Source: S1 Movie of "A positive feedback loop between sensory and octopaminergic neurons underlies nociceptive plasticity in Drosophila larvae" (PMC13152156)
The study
The authors use light to activate class IV dendritic arborization (C4da) sensory neurons, which detect noxious stimuli, in Drosophila larvae during development, and test whether this earlier experience changes later behaviour and neuron activity.

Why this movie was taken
It is the representative recording for a naïve larva, kept in the dark during development; a companion movie shows a previously stimulated larva. C4da neurons express the calcium indicator GCaMP6s and the red-light-gated channel CsChrimson. An intact, mechanically restrained third-instar larva was imaged by two-photon microscopy, in a single focal plane, in the dendritic field near the soma. A 620 nm LED activates the neurons (protocol: ten 30 ms pulses over 1 s, repeated every 30 s). One panel; false colour from black (0) to pale yellow (16), units not printed, probably ∆F/F0. Scale bar 10 µm. No clock or stimulus mark is visible in the two frames seen. The methods give 10 frames per second after averaging, so 101 frames may be about 10 s, but playback timing and LED intensity are not stated for this file.

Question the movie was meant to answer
Does the GCaMP6s signal change in C4da neurons of a naïve larva around light activation, and if so when, where and by how much?

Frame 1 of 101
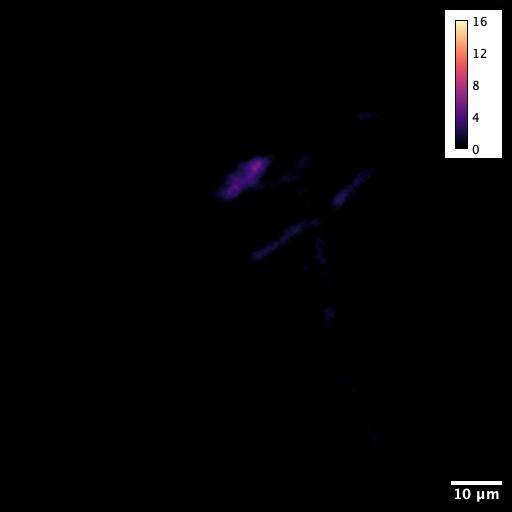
A class IV da neuron spreads its branched dendrites beneath the larval epidermis, where they detect harsh touch, heat and parasitoid wasp attack, and sends its axon to the ventral nerve cord to drive escape. Here red light replaces the noxious stimulus: CsChrimson passes cations and depolarizes the membrane, which should open voltage-gated calcium channels. GCaMP6s brightens as it binds that calcium, so it reports calcium entry rather than spikes directly, and its slow decay outlasts brief activity. The experiment asks how strongly a neuron without earlier light activation responds, as the reference for previously stimulated larvae.

The neuron appears to be near a low-calcium state, with thin dendrite segments reading only about 1–3 on the scale. A thicker compartment, roughly 13 µm long, reads about 4–7; it is probably the soma or a proximal dendrite, and its larger volume of indicator could explain the higher signal without more calcium. The dendrites look broken because only stretches lying within the focal plane are visible. If the scale is ∆F/F0, these values mean the neuron is already above its reference level, from spontaneous activity or an earlier pulse. One frame cannot distinguish these possibilities, nor show whether the LED has fired.

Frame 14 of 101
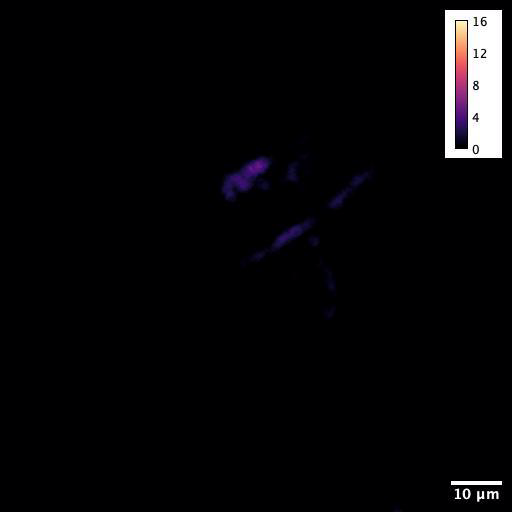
The neuron holds a steady calcium level over these 13 frames, about 1.3 s if the stated frame rate applies, so no calcium response has begun. The thick compartment flickers around 4–8 and the dendrites around 1–4, with no lasting rise or spread along a branch. Strong CsChrimson activation would be expected to open voltage-gated calcium channels and brighten the connected branches within tenths of a second, so the LED has probably not fired yet, though a weak or ineffective pulse is possible.

The level does not fall steadily either. GCaMP6s usually loses calcium over about a second or more, so this weakens my earlier idea that the signal is the tail of a recent pulse. Resting indicator fluorescence or low tonic calcium fits better, and a resting level this far above zero makes the ∆F/F0 reading of the scale less certain. The two oblique dendrite segments briefly join, so they are probably one continuous branch that slips slightly through the focal plane, which may also cause some of the flicker.

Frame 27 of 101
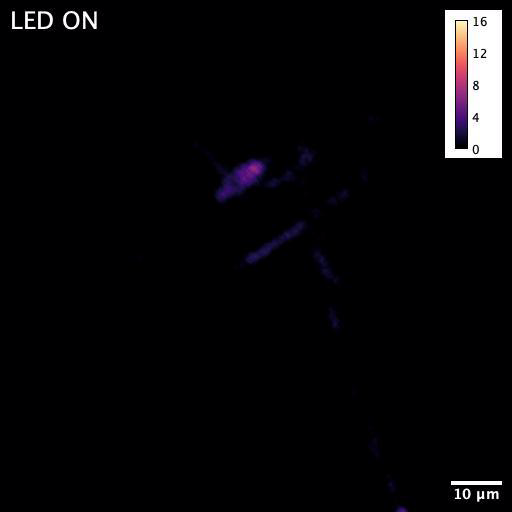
The red light is now on: the LED label first appears at frame 26, so frames 1 to 25 were a pre-stimulus baseline, as I suspected. CsChrimson should now be passing cations and depolarizing the membrane. Calcium entry and GCaMP6s binding come after that, and the indicator takes a few tenths of a second to brighten fully.

A calcium response is probably just starting in the thinnest branches. The far end of the long branch, a thin process leaving the thick compartment and a branch on its opposite side all stayed almost undetectable through the baseline and now show faintly above that range. The thick compartment has not risen beyond its earlier flicker, and one frame is too little to be sure. The background stays dark, which argues against LED light leaking into the detector.

The oblique dendrite is harder to read. Its main segment and the segment beyond the long branch both faded over roughly the last ten frames before the light, while the thick compartment held steady, so they were probably drifting slowly out of the focal plane rather than losing calcium. Only the main segment recovers in this frame. A true response should climb above the baseline range in several branches together and persist.

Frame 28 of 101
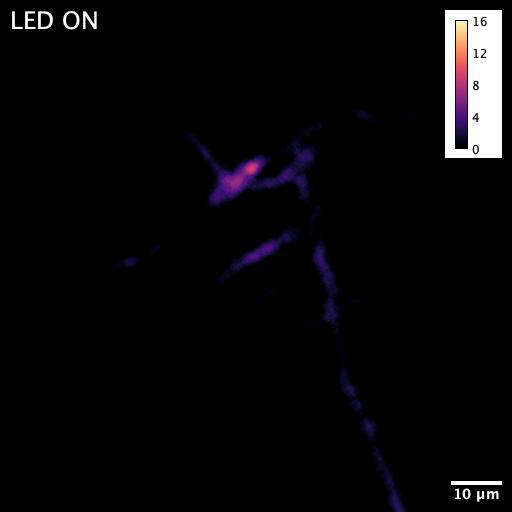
The neuron is now probably letting calcium in across its arbor, the first change since the LED label appeared that looks like a response. Within one frame, about 0.1 s, the thick compartment rises from about 8 to 9–10 at its peak and brightens along its middle. The main oblique dendrite roughly doubles to about 4–5, and the long distal branch becomes nearly continuous. These parts brighten together, with no wave spreading outward that this frame rate can resolve. That fits CsChrimson depolarizing much of the membrane at once and opening voltage-gated calcium channels, although the channel passes some calcium itself.

Some of the gain is probably a focus shift: the thick compartment changes outline, the oblique dendrite's brightest stretch moves, and a short segment beyond its far end disappears. Light may also have made the larva's body wall contract. Processes now clearly join the thick compartment, supporting a soma or proximal branch point. The rise meets my several-branches test, but persistence is still unproven.

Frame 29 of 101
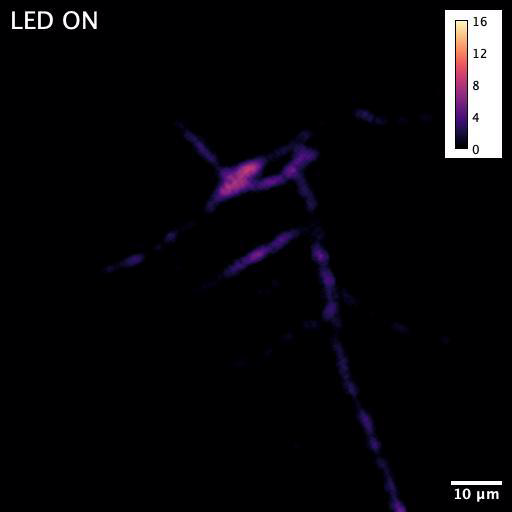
The neuron is still gaining calcium, and the rise now extends through nearly every branch in view. The oblique dendrite climbs from about 4–5 to 5–6, the long branch reaches about 4–5, and fine side branches on both sides of it become detectable. In the thick compartment, the small spot near 10 is replaced by a broad level of about 7–9, so that spot was a poor measure of the response, and the gain is in how much of the compartment is elevated.

Gains on all sides with little lost fit calcium entry better than a focus shift, which should dim some branches as it brightens others, though movement may still contribute. If the protocol applies, about one light pulse arrives per frame, so calcium from successive depolarizations probably adds up while slow GCaMP6s catches up. The beads on the long branch could be local swellings or uneven focus, so they need not be calcium hotspots.

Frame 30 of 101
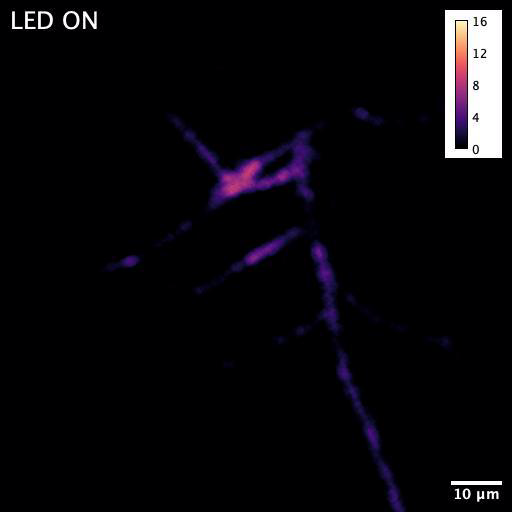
The neuron keeps its raised calcium for a third frame, about 0.2–0.3 s after the rise began, but the gain is now smaller and uneven. The thick compartment stays near 8–9 over a slightly larger area. The clearest increase is in the lower process leaving it, now about 7–8 in one stretch, while fine side branches become traceable farther out. Continued CsChrimson-driven calcium entry plus slow GCaMP6s binding could explain this, although three frames are too few to call a plateau.

Part of the change is probably movement through the focal plane: the oblique dendrite brightens to about 6–7 in its middle as its upper end dims. The long branch's beads also shift and merge within one frame, which favours uneven focus or noise over fixed swellings or calcium hotspots.

Two processes now enclose a dark gap. Sister C4da dendrites normally avoid each other, so a true closed loop of dendrite is unlikely; the processes could pass at slightly different depths and only look joined. A nucleus that excludes GCaMP inside a thin shell of cytoplasm is another possibility.

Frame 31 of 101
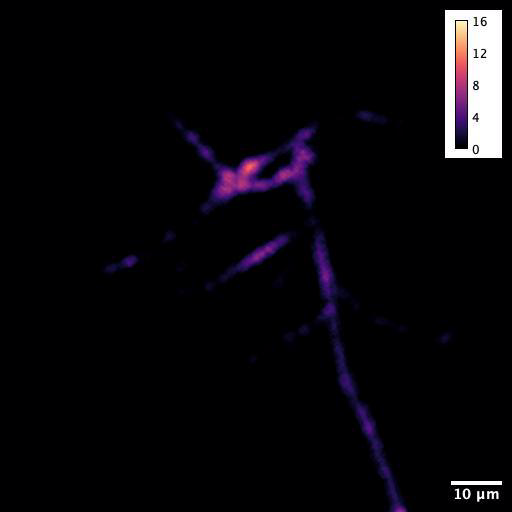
The neuron's calcium signal is still climbing as the light train ends: the LED label is gone, yet no branch falls back toward baseline. The gain is clearest around the dark gap, in the lower process, the upper strand and the bend where they meet, and smaller along the long branch. A signal that outlasts the light cannot be LED leakage. The continued rise fits GCaMP6s still catching up with calcium already inside, although CsChrimson also closes with a delay, so some entry may continue.

The thick compartment peaks near 10–11 in one small spot beside the dark gap, while the rest stays around 7–9. A similar spot vanished after one frame before, so that spot alone would not show a further rise. The oblique dendrite holds about 6–7.

The label lasted five frames, 26 to 30. If it marks the whole 1 s train, each frame is about 0.2 s, so the baseline lasted about 5 s, two pulses fall in each frame, and my earlier times were probably too short by half.

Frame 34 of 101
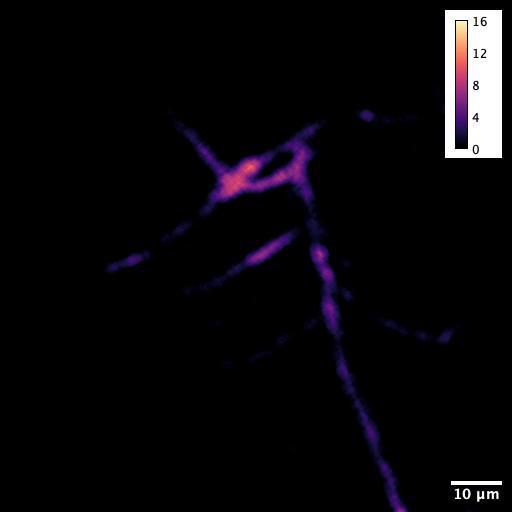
The neuron holds its calcium high after the light has ended, so the response now passes the persistence test I set: several branches have stayed above baseline for seven frames, the last four without the LED label. The thick compartment even gains slightly, from mostly 7–9 to a broader 9–10. Its brightest spot moves between frames, so only the broad level is informative. The oblique dendrite stays near 6–7 and the long branch near 5–6.

Slow GCaMP6s kinetics could account for this plateau, but the small late gain may also mean calcium entry briefly continues, through slowly closing CsChrimson, after-firing or release from internal stores. Movement through focus could contribute. Thin dendrites, with more membrane per volume, would be expected to clear calcium first, yet they show no clear fall, so recovery has not visibly begun.

The long branch's beads rearrange again, consistent with uneven focus, while the dark gap persists as a stable part of the cell's structure.

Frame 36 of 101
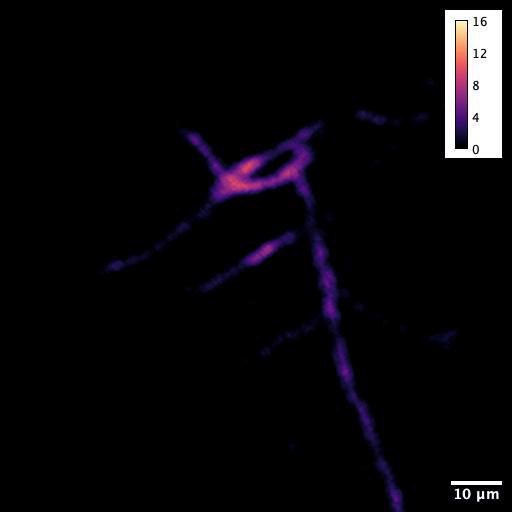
The neuron is still holding nearly all of its calcium, and the late gain in the thick compartment has stopped: its broad level stays near 8–9 with no further rise. Calcium entry and removal are probably close to balanced here, or GCaMP6s is releasing calcium too slowly for clearance to show. Two frames, about 0.4 s if the LED label marked the 1 s train, are short compared with its usual decay.

The thin branches have not visibly begun to recover. The near half of the long branch slips slightly while a stretch of its far half brightens, the oblique dendrite keeps about 6–7 in its middle, and fine side branches dim and return. Opposite changes along one branch fit noise or movement through focus better than clearance.

The dark gap keeps a closed rim with processes leaving both ends, so a nucleus excluding GCaMP remains as plausible as separate branches.

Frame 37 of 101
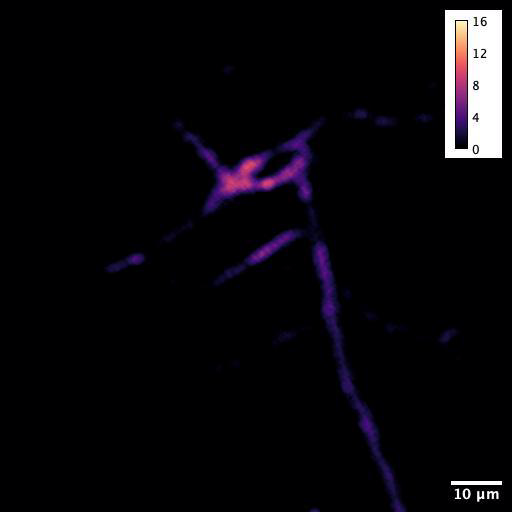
The neuron's calcium does not change measurably in this frame; the high level after the light simply continues. Broad parts of the thick compartment stay near 8–9, with small spots near 10. The oblique dendrite loses its brightest spot and evens out at about 5–6, but its average barely moves, and the long branch is only marginally dimmer.

Pumps and exchangers should lower calcium sooner in thin processes, which have more membrane per volume, so a dip there is where recovery would be expected first. This one is within the flicker already seen. A bead on the lower process leaving the compartment brightens as the stretch beside it fades, and a distal side branch brightens slightly while its neighbour dims. Such opposite changes point to movement through focus or noise.

The rim of the dark gap thins along its upper side, slightly favouring separate processes over cytoplasm around a nucleus, though a focus shift could do the same.

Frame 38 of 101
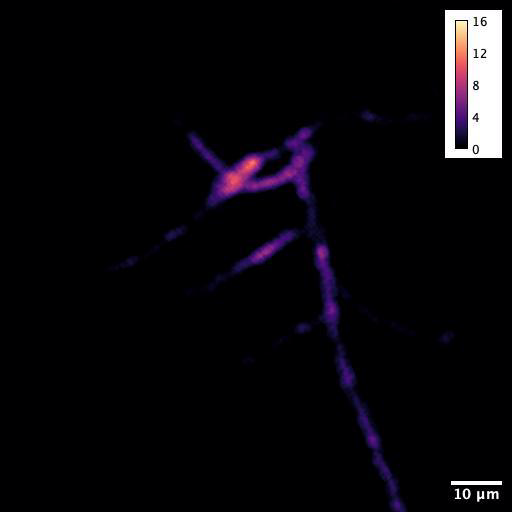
The neuron still holds its calcium, and the small dip in the oblique dendrite has already reversed, confirming it as noise or movement through focus. The oblique dendrite regains about 6–7 in its middle, and the long branch rises to about 6–7 at its near end while its far half stays around 4. Calcium should not rise again within one frame without new entry, and no LED label has returned.

The thick compartment concentrates its signal into a band near 10–11, while the process below the dark gap loses its bright bead and evens out at about 6–7. Opposite changes a few micrometres apart suggest the focal plane shifted rather than calcium moving from one part to the other.

The rim of the gap now almost breaks on its upper side, and its far end separates into distinct strands. That further favours separate processes crossing or branching around the gap over cytoplasm surrounding a nucleus.

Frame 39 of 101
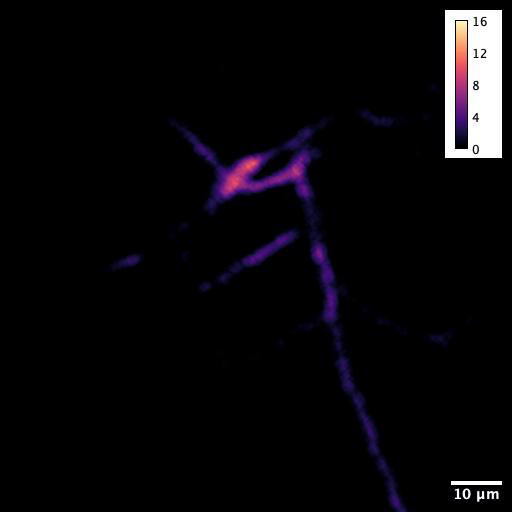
The neuron still holds high calcium in its thick compartment, near 9–10 at its brightest, while its thinner dendrites read lower again. The oblique dendrite falls from about 6–7 to 4–5 in its middle, the long branch slips to about 5 near the compartment and 3–4 farther away, and a fine side branch nearly disappears. Faster clearance from thin processes would explain this, but the same dip at frame 37 reversed one frame later, so only a decline that lasts would show recovery.

Focus is clearly shifting too: the bend where the lower process meets the long branch brightens to about 9, and the process on the opposite side of the compartment dims yet becomes traceable farther out.

The upper rim of the dark gap is now a continuous thin strand that runs on past the bend, with a narrow opening between them. The gap is therefore most likely a space between two diverging processes, and last frame's near-break was probably a focus effect.

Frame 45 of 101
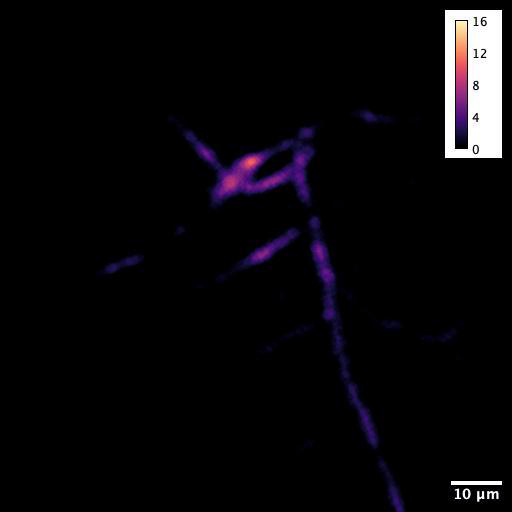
The neuron has probably begun to clear its calcium, slowly and incompletely. The thick compartment slips from a broad 9–10 to about 7–8, apart from one small spot near 11, and the bend where the lower process meets the long branch falls from about 9 to 5–6. The long branch stays at or below about 5–6 throughout and never regains the 6–7 of frame 38, while its fine side branches remain faint. With no LED label to signal new entry, pumps and exchangers removing calcium, reported late by slow GCaMP6s, would explain such a gradual fall.

The oblique dendrite does not follow: it recovers to about 6–7 and then settles near 5–6, above its frame 39 level. This weakens my idea that thin processes clear first, though focus still confuses the comparison, as the new break in the long branch just below the bend suggests. Much of the arbor still sits above its pre-light level, so recovery is far from complete.

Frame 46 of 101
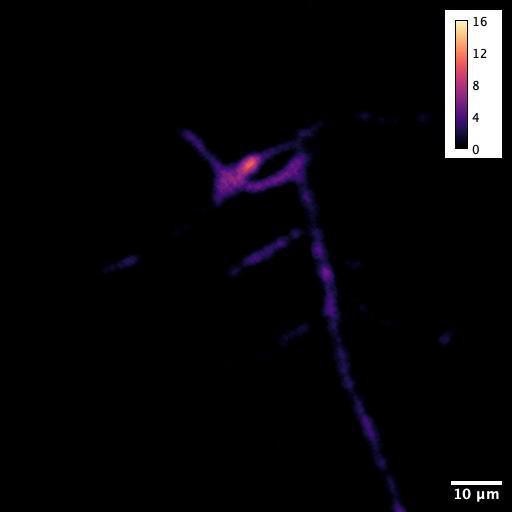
The neuron continues to clear calcium, and the fall is now shared more widely. The thick compartment's body evens out from patches near 9 to about 6–7, the process below the dark gap slips from about 7–8 to 6, and the process on the compartment's far side loses its brighter stretch. The oblique dendrite, which had held out, drops from about 6 to 4. Declines on several sides without matching gains fit pumps and exchangers removing calcium better than a focus shift alone, though the oblique dendrite has dipped and recovered before.

The long branch changes little, staying near 5 at its brightest, and its break below the bend closes, so that break was probably a focus or noise effect.

One spot beside the gap stays near 11 in the same place as its surroundings dim. My earlier view that such spots are only passing flicker may not hold here: it could be a thicker or better-focused stretch, or locally slower clearance, and two frames cannot tell these apart.

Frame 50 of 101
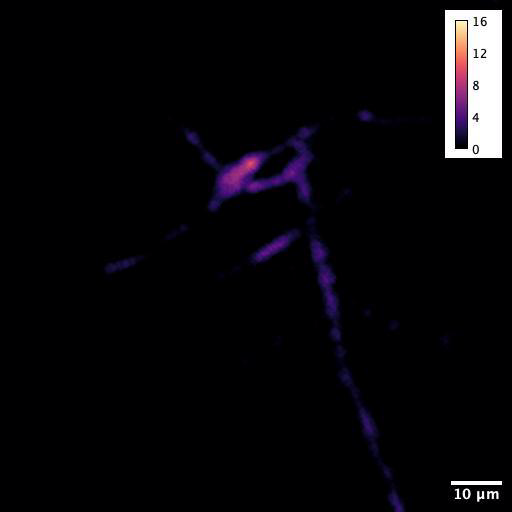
The neuron keeps clearing calcium slowly, and over these four frames the fall shows best in the branches. The long branch dims along its length, to about 2–3 in parts of its far half, the process on the far side of the thick compartment loses about a third of its signal, and the process below the dark gap weakens slightly. The thick compartment's body holds its level apart from flicker. The shared decline at frame 46 has therefore lasted in most branches, which fits pumps and exchangers removing calcium. Overall, well over half of the light-evoked rise remains.

The oblique dendrite is the exception: it returns from about 4 to near 5. No LED label returns, so this rebound need not mean new calcium entry, and its sharp drop at frame 46 was probably partly noise or a focus shift.

The spot beside the gap remains the brightest part of the compartment, near 9–10 in the same place, so it is not random flicker; a thicker or better-focused stretch seems likelier than sustained local calcium entry. The break below the bend also reopens and persists, probably where the branch leaves the focal plane. The bend now meets the upper strand, leaving the gap's identity less certain.

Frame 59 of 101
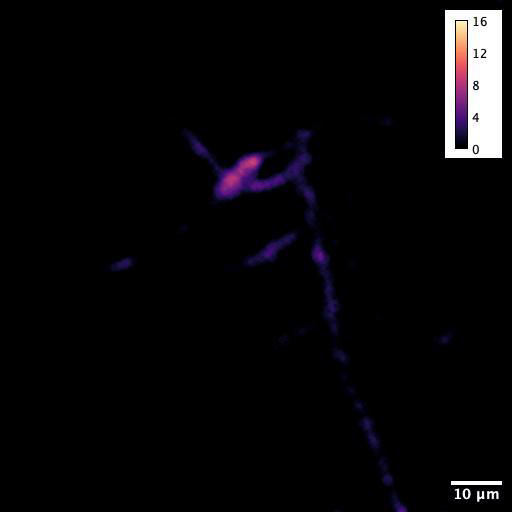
The neuron is only about halfway through recovery, with thin dendrites falling ahead of the thick compartment. The long branch drops from near 5 to about 3 along most of its length, apart from one bead near 5, and its far half breaks into faint beads. The process below the dark gap and the bend weaken too, to about 4–5 and 3–4. All of these remain clearly above their pre-light levels, when most of the long branch was barely detectable. Across the visible arbor roughly 40% of the light-evoked signal remains, while the thick compartment's body keeps nearer 60% and still reads about 8–9 at its brightest.

The oblique dendrite slips from about 5 to 3–4 and is the one branch close to its earlier range. It was also the branch most disturbed by focus, so it is a poor guide to the rest.

This more lasting decline revives the thin-processes-first idea I doubted at frame 45: pumps and exchangers probably empty small volumes faster. Slow focus drift away from the thin branches remains possible, and the faintest branches would seem to vanish early because they start closer to the detection limit.

The spot beside the gap fades slightly and the compartment's body now nearly matches it, so it was not a fixed calcium source. The break below the bend closes again, consistent with movement through focus.

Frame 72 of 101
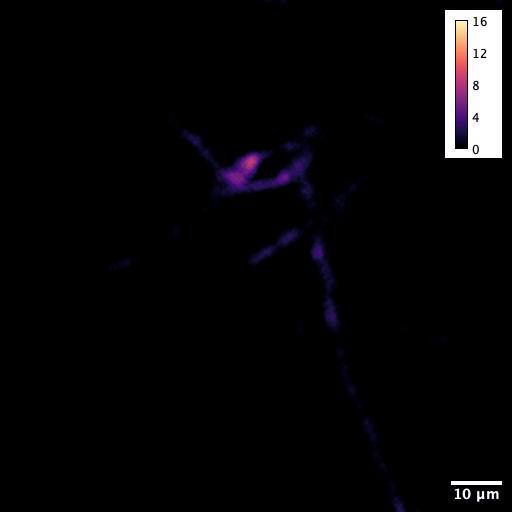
The neuron's calcium keeps falling and the thick compartment is now following the thin dendrites, but recovery is incomplete. About a quarter of the light-evoked signal remains across the visible arbor. The body of the thick compartment slips unevenly from about 8–9 to 5–6 and on average still sits above its pre-light range; the lobe beside the dark gap peaks near 8–9. The far half of the long branch fades from about 2–3 to 1–2, while the process below the gap and the near half of the long branch remain well above their starting levels. Pumps and exchangers probably clear the larger volume later, and no LED label returns to renew calcium entry.

The compartment's lower end also changes outline, so focus drift may exaggerate its fall. The bright lobe could be a thicker or better-focused part rather than retained calcium.

The oblique dendrite stays low, around 3, and a faint process is reappearing on the far side of the long branch, in line with it. This is the second oblique segment seen before the light, which disappeared as the response began. Its return while other branches dim cannot be calcium clearance, so the tissue is probably drifting back toward its original depth.

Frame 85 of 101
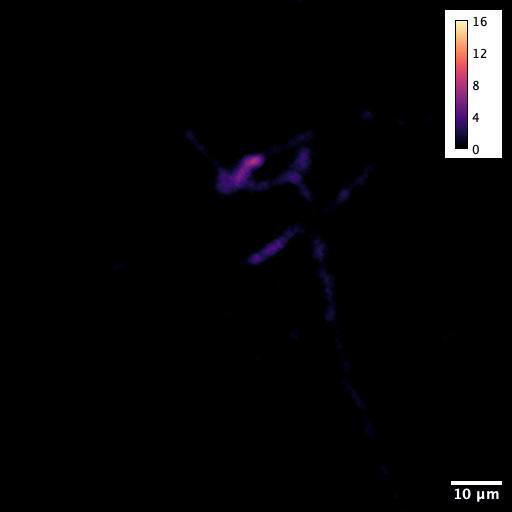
The neuron is approaching its pre-light calcium level but is still declining, with about a sixth of the light-evoked signal left across the visible arbor. The process below the dark gap thins from about 4–5 to 3, the long branch slips from about 3–4 to 2 near the break, and its far half nearly vanishes. The thick compartment's body dims further and is close to its starting range. Pumps and exchangers are probably still removing calcium, and with no LED label there is no sign of renewed drive. The far half is now so faint that focus drift or bleaching may add to its loss.

The oblique dendrite goes the other way. It brightens to around 4 and the segment beyond the long branch strengthens with it, nearly to its pre-light brightness. Other branches keep falling, so this is better explained by the oblique dendrite returning to the focal plane than by new calcium, and it says nothing reliable about the order of recovery.

The two segments now repeatedly line up across the break, as they did before the light, favouring one dendrite meeting or crossing the long branch there.

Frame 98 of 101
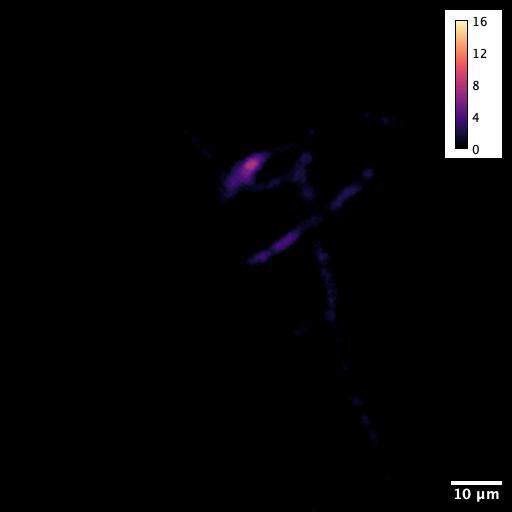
The neuron's calcium is now near its pre-light level, and the decline continues only very slowly over these 13 frames. The process below the dark gap and the near half of the long branch each lose a little more but stay above where they started, while the thick compartment's body and the far half of the long branch are essentially back. The lobe beside the gap varies around 7–9. Calcium removal probably almost balances resting entry again. No LED label or second rise appears, as expected if the next train is 30 s after the first.

Recovery does not look identical everywhere. The oblique dendrite holds around 3–5, above its early average, and the segment beyond the long branch brightens further, to its frame 1 level. Both changes run against the falling calcium elsewhere, so continued focus drift explains them more easily than lasting local calcium differences.

The oblique dendrite runs almost unbroken past the long branch at frame 89, strengthening the case for one dendrite meeting or crossing it there; one focal plane cannot distinguish a branch point from a crossing at another depth.

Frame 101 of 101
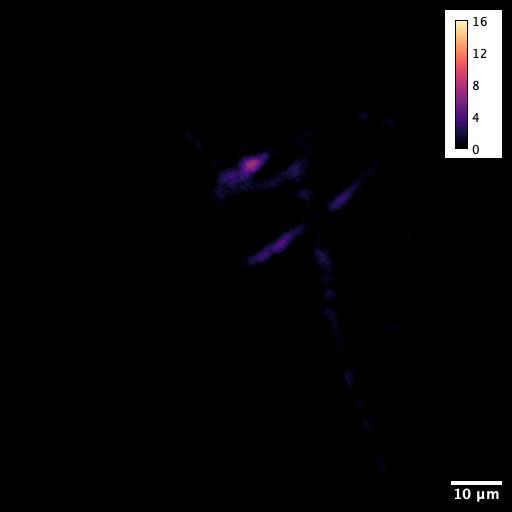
The neuron ends the movie nearly at rest, with no new response over these last three frames. The thick compartment's body and the distal branches are back at their pre-light level. The process below the dark gap and the near half of the long branch keep a small excess, so about a tenth of the light-evoked signal remains, some of which may reflect a slightly different focal plane. The lobe beside the gap stays around 7–8 and the oblique dendrite near 4.

The movie therefore shows one reversible response in this naïve larva. Calcium rose from frame 27–28, kept climbing for a few frames after the LED label ended, stayed near its maximum until about frame 41, and then declined gradually, reaching half its peak rise at about frames 53–55. The thick compartment's body rose about threefold and its lobe twofold, while most thin branches rose several-fold from almost undetectable levels. CsChrimson-driven depolarization with calcium entry, then slow clearance, probably explains this. Fine and distal branches halved before the thick compartment, but focus drift and their low starting level leave my thin-processes-first order unproven. Whether earlier stimulation alters the response needs the companion recording and more larvae.

